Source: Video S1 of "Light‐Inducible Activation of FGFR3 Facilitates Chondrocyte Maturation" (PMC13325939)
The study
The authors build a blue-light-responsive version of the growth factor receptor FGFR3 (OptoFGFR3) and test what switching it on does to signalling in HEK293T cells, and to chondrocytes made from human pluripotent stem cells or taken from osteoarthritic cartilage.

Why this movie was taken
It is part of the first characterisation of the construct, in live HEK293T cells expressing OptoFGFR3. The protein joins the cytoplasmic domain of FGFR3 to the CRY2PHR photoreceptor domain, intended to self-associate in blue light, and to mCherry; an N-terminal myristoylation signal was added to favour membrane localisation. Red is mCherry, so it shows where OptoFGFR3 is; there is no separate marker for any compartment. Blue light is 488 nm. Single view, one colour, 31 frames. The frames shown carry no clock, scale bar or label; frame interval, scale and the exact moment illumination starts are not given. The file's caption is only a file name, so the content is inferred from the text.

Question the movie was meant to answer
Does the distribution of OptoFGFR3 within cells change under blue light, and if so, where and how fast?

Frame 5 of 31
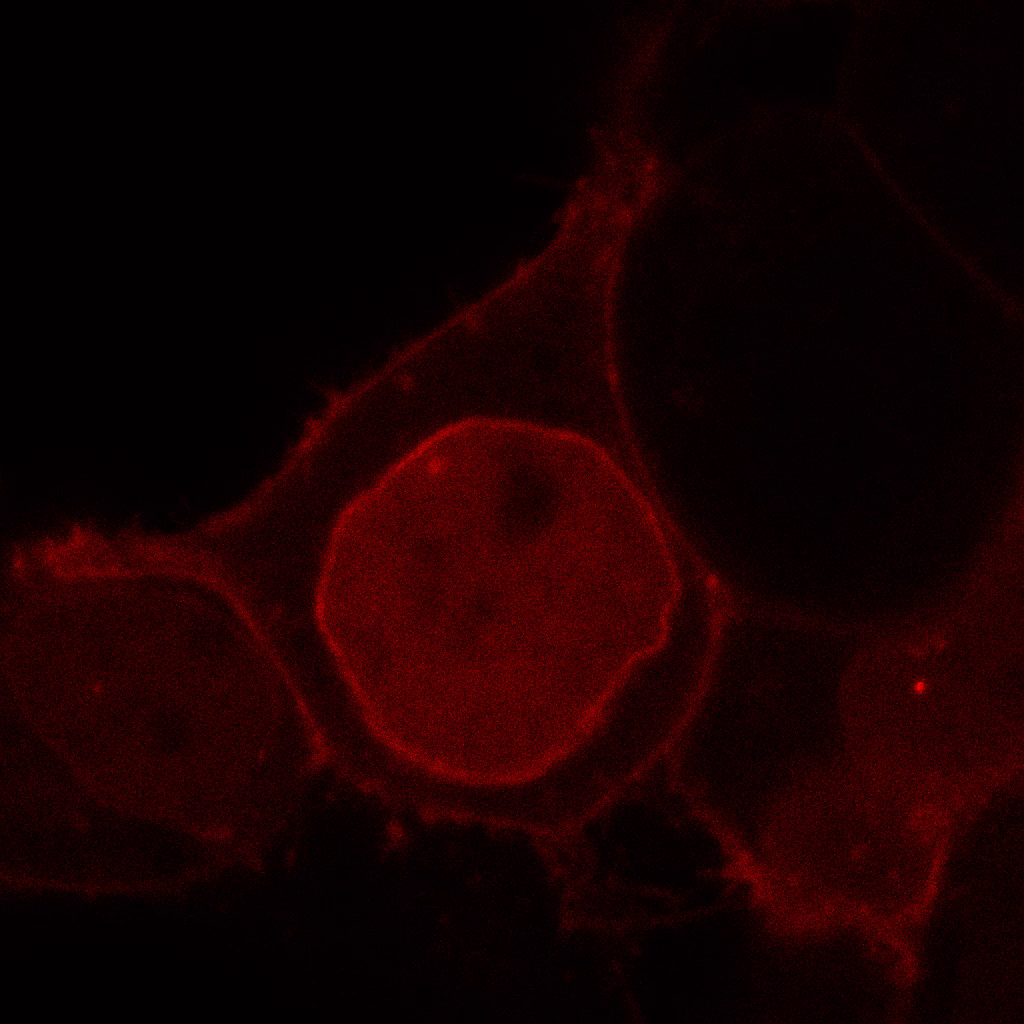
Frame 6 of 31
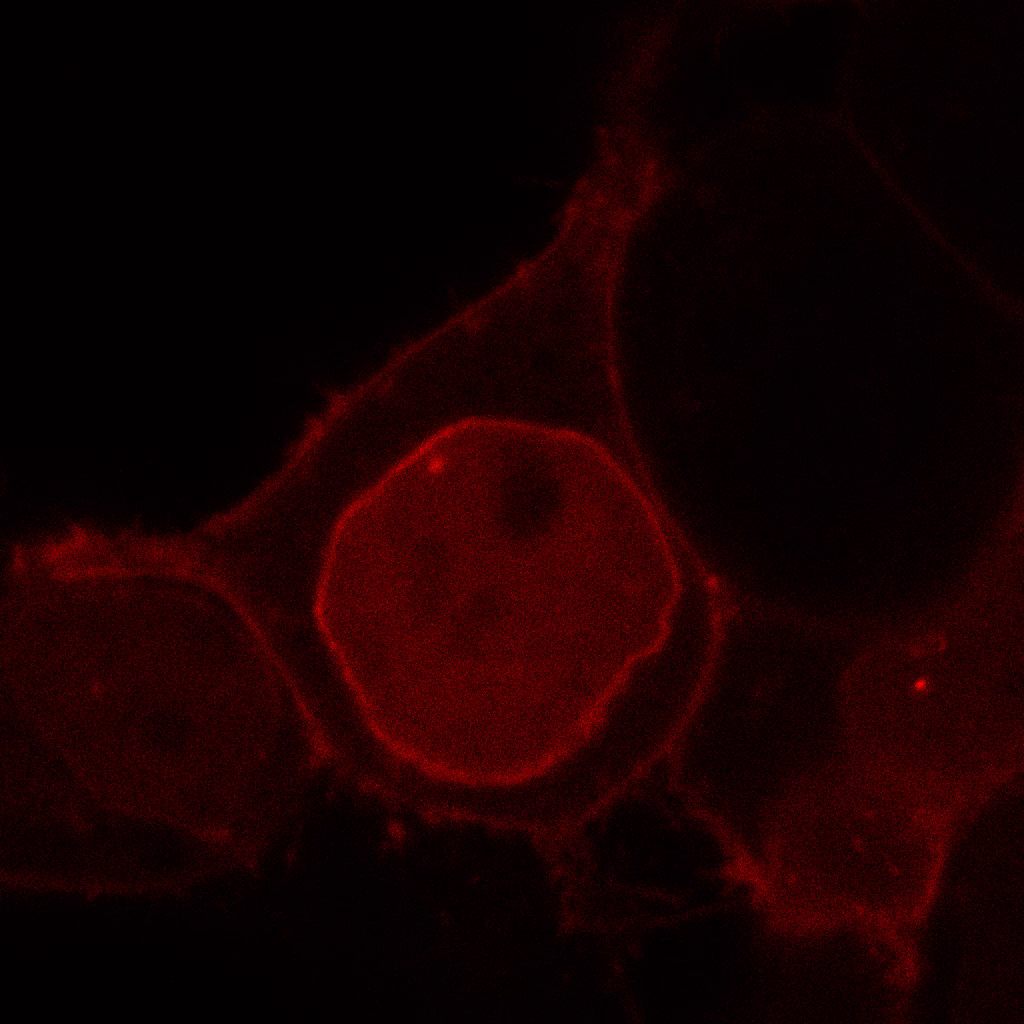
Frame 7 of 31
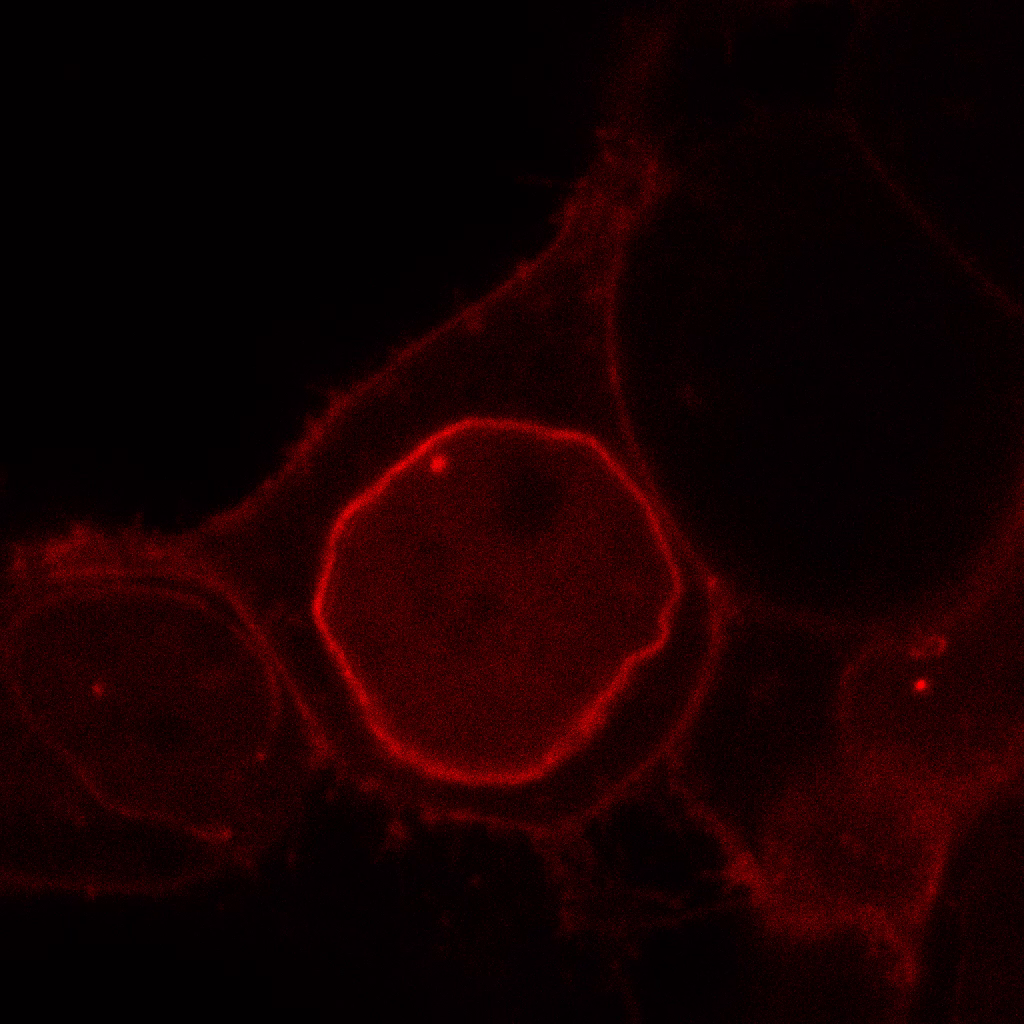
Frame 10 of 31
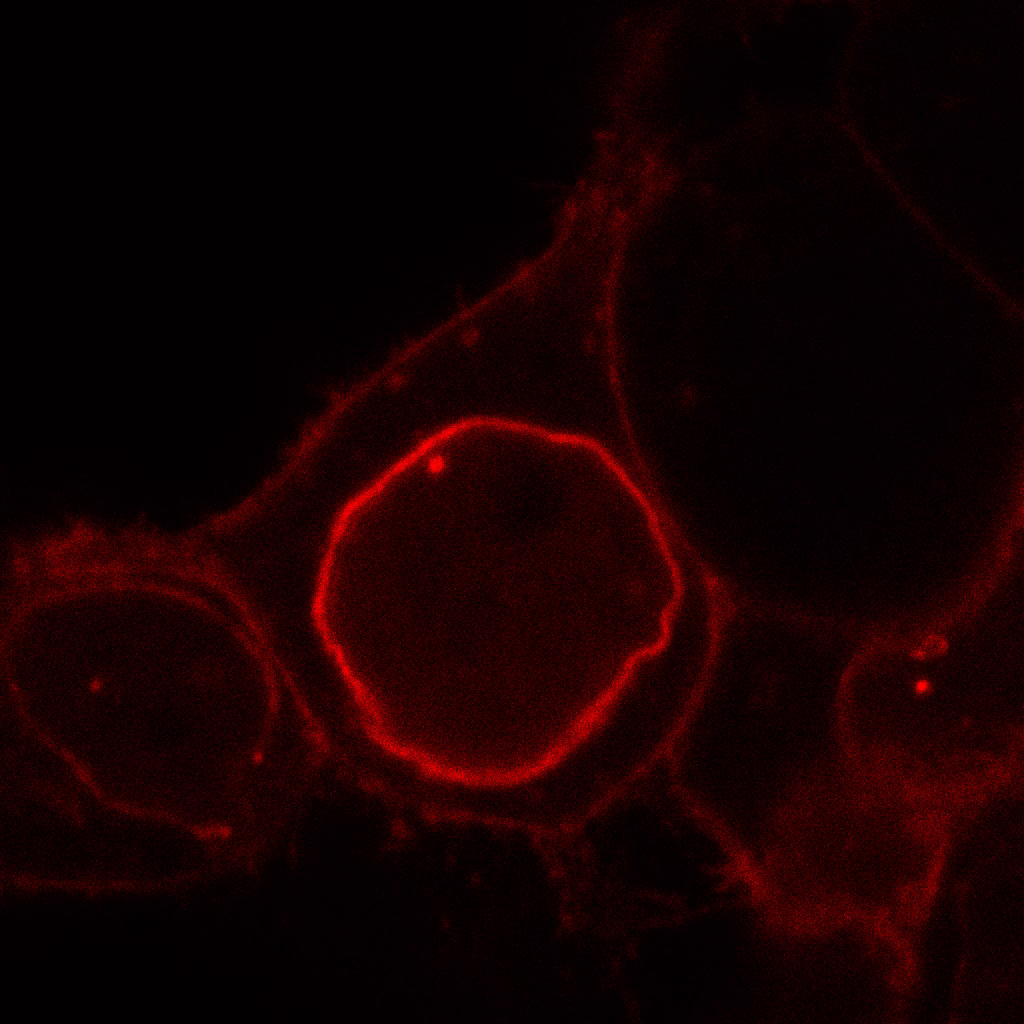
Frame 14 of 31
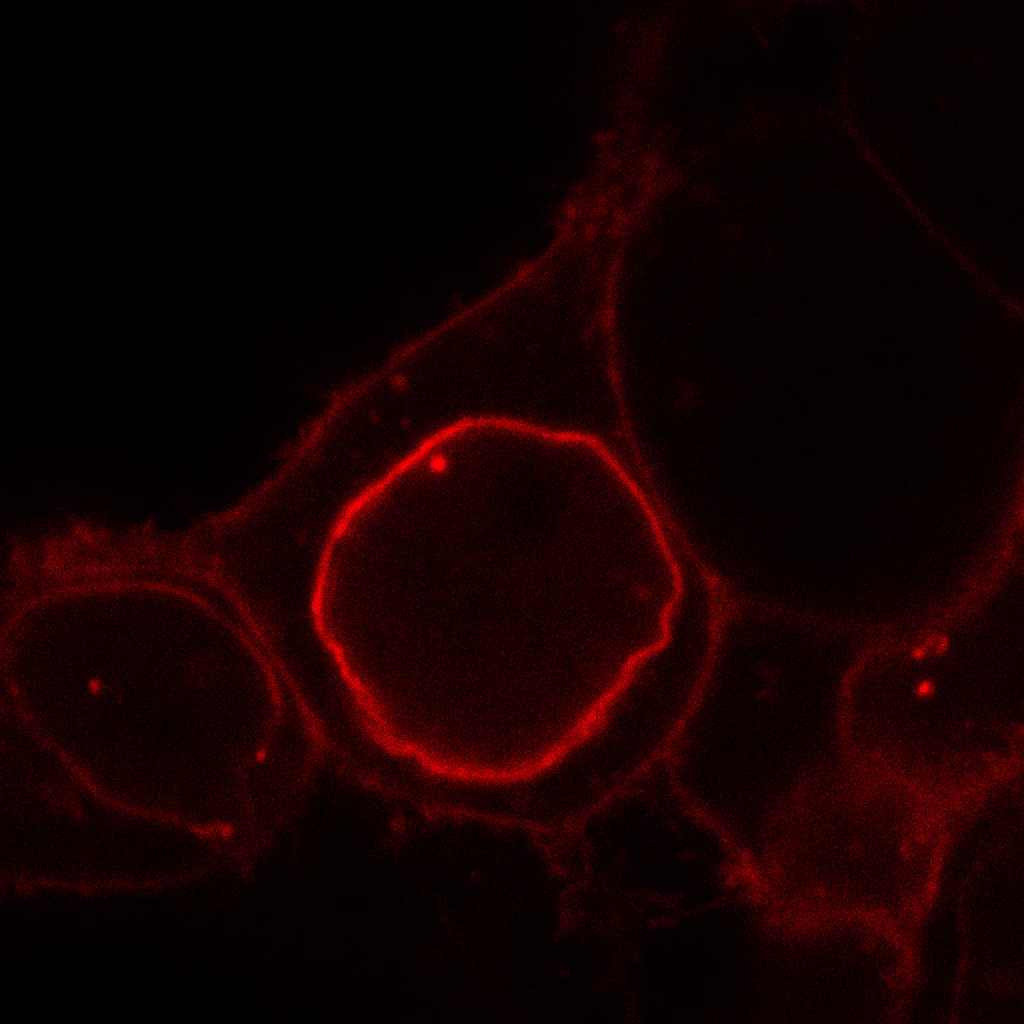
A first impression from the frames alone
Nucleoplasmic OptoFGFR3 relocates within about one frame to the nuclear envelope, a site the construct was not designed to target. Frames: at frame 7 the probable nucleoplasm drops while the rim brightens all round. Depletion continues in shrinking steps until about frame 14, with an unchanged outline and no wave of nucleoplasmic foci. Established: the myristoyl group was added for membrane localisation and CRY2PHR for self-association, so plasma membrane recruitment or clusters would be the simple expectations. Inference: oligomers carrying several myristoyl groups may be trapped at the inner nuclear membrane. Binding to lamina or envelope proteins, or stalling of enlarged complexes at nuclear pores, would also give a rim. If this is general, lipid-anchored optogenetic receptors may report or perturb the envelope, and whole-cell readouts would mix nuclear and plasma membrane kinase.

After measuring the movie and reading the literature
Light drives a nuclear kinase to its envelope
In all four nuclei that visibly contain it, a light-clustering FGFR3 fusion brightens at the nuclear rim within a frame or two of the change, an effect the authors already report as condensation; why it goes there is untested, though sticking by clustered weak lipid anchors is a good guess.

What cannot be tested comes first. There is one movie, no light-on mark, no envelope marker and no mutant. That blue light causes the change rests on the authors' text; the mechanism is inference.

The event itself is real. All 4 of 4 nuclei with visible signal gain rim brightness at frame 7, and 3 of 4 clearly lose interior signal. In the central nucleus the interior is steady for five frames, slips to 0.94 at frame 6, then 0.71, and reaches 0.41 by frame 14, while the rim rises to 1.32 and then 1.54. Drift is at most half a pixel over that time, the outline is stable, and fading in a dim cell is slow. 'Within about one frame' fits the onset; completion takes six to eight frames.

A weaker rim already exists at frame 1. Depletion is nearly equal at all depths, as expected if molecules mix faster than they are captured. General droplets do not form, but individual spots brighten and one appears late.

The first reader expected plasma membrane recruitment and did not report it. I tested it. Membrane signal rises on 5 of 7 lines, typically 8-16%, and on 0 of 2 control lines through cytoplasm. Neither right-cell line shows a majority rise. Cytoplasm falls beyond the fading reference in the central cell, in 1 of 2 right boxes and in 0 of 2 left boxes. So the full two-membrane pattern is met in 1 of 3 cells.

The source paper reports the central finding outright, citing this video, with images and a plot. It calls it phase-like condensation and gives no mechanism for the site. Its supplementary images of this experiment could not be opened.

I lean towards avidity, about even odds. The N-terminus is a Src-type myristoylation peptide running into more basic residues. One such anchor is weak (established); several on an oligomer should hold (inference). Opto-Dab1 is a precedent at the plasma membrane, and peripheral helices sent into the nucleus can bind the inner nuclear membrane. Against it, the rim gain far exceeds the plasma membrane gain, which would also suit binding to lamina or envelope proteins. Surface wetting is open too.

The deciding experiment is a G2A form beside myristoyl-CRY2PHR-mCherry lacking FGFR3, scored at both membranes with an envelope marker and a dark control. Interest is low because the observation is published; what is left is a modest, testable correction to its label.

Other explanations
1. Phase-like condensation on the nuclear membrane (the authors' wording), about 18%. For: CRY2 clusters; spots brighten and one appears. Against: 99% of rim angles gain, no general droplets or coarsening. Surface wetting is not excluded and has not been tested.
2. Oligomers binding lamina or envelope proteins through FGFR3 or CRY2, about 20%. For: the pre-existing rim, and a rim gain much larger than the plasma-membrane gain. Against: needs a second cause for the plasma-membrane gain. Not testable here.
3. Stalling at nuclear pores, about 6%. For: would give a rim. Against: a rim present before the change and fast depletion; weak evidence, as the frame interval is unknown.
4. Separate outer-membrane/ER recruitment plus nuclear loss, about 3%. Against: no ER network lights up.
5. Focus, drift, bleaching or display, under 2%. Against: core and rim move in opposite directions, stable outline, slow fading.
6. Laser damage or nuclear rupture, about 1%. Against: intact outline, central cytoplasm falls rather than fills.

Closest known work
Nearest: PMC13325939 (source, opened): same event, same movie, already reported and plotted. Left as new: only the time course, the rim before the change, the small plasma-membrane gain, and the avidity reading.
PMC5363252 (opto-Dab1, passages opened): CRY2olig clustering moves a cytosolic fusion to the plasma membrane in HEK293 cells, t1/2 about 50 s, reversible; the authors propose avidity for PI(4,5)P2. Same principle; different compartment, anchor and membrane.
PMC13530154 (amphipathic helix screen, passages opened): ER/Golgi-binding helices bind the inner nuclear membrane when sent to the nucleus; low avidity is offered for one that fails. Same destination; no light, no myristate.
PMC6468866 (opto-FGFR1 in membrane, cytoplasm or nucleus, passages opened): LOV domain; no envelope recruitment in the passages found.
PMC5482817 and PMC5601944 (passages opened): CRY2 clusters in the nucleus and on membranes; no nucleoplasm-to-envelope shift in the passages read.
Ten title/abstract searches of open papers returned no other light-driven nucleoplasm-to-envelope shift of a myristoylated CRY2 fusion.

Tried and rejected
Bleaching, drift, focus, saturation, repeated frames. An inward depletion front. General micro-foci: texture flat, though individual spots are seen. The claim that the cytoplasm loses signal in general: holds in the central cell, in 1 of 2 right boxes, in 0 of 2 left boxes. The claim that all plasma membranes gain: 5 of 7 lines, neither right-cell line. Discarded as misplaced or contaminated: some spot and neighbour boxes; 'L bottom' and 'L top-right' in a check (the first missed the membrane and was redrawn in a check, the second crosses the left nuclear rim); 'dim cell lower-right edge' in a check (likely includes the right nuclear rim); 'L cyto' in a check (rose to about 1.1, then fell). Inner versus outer membrane: not resolvable. Supplement images: not openable.

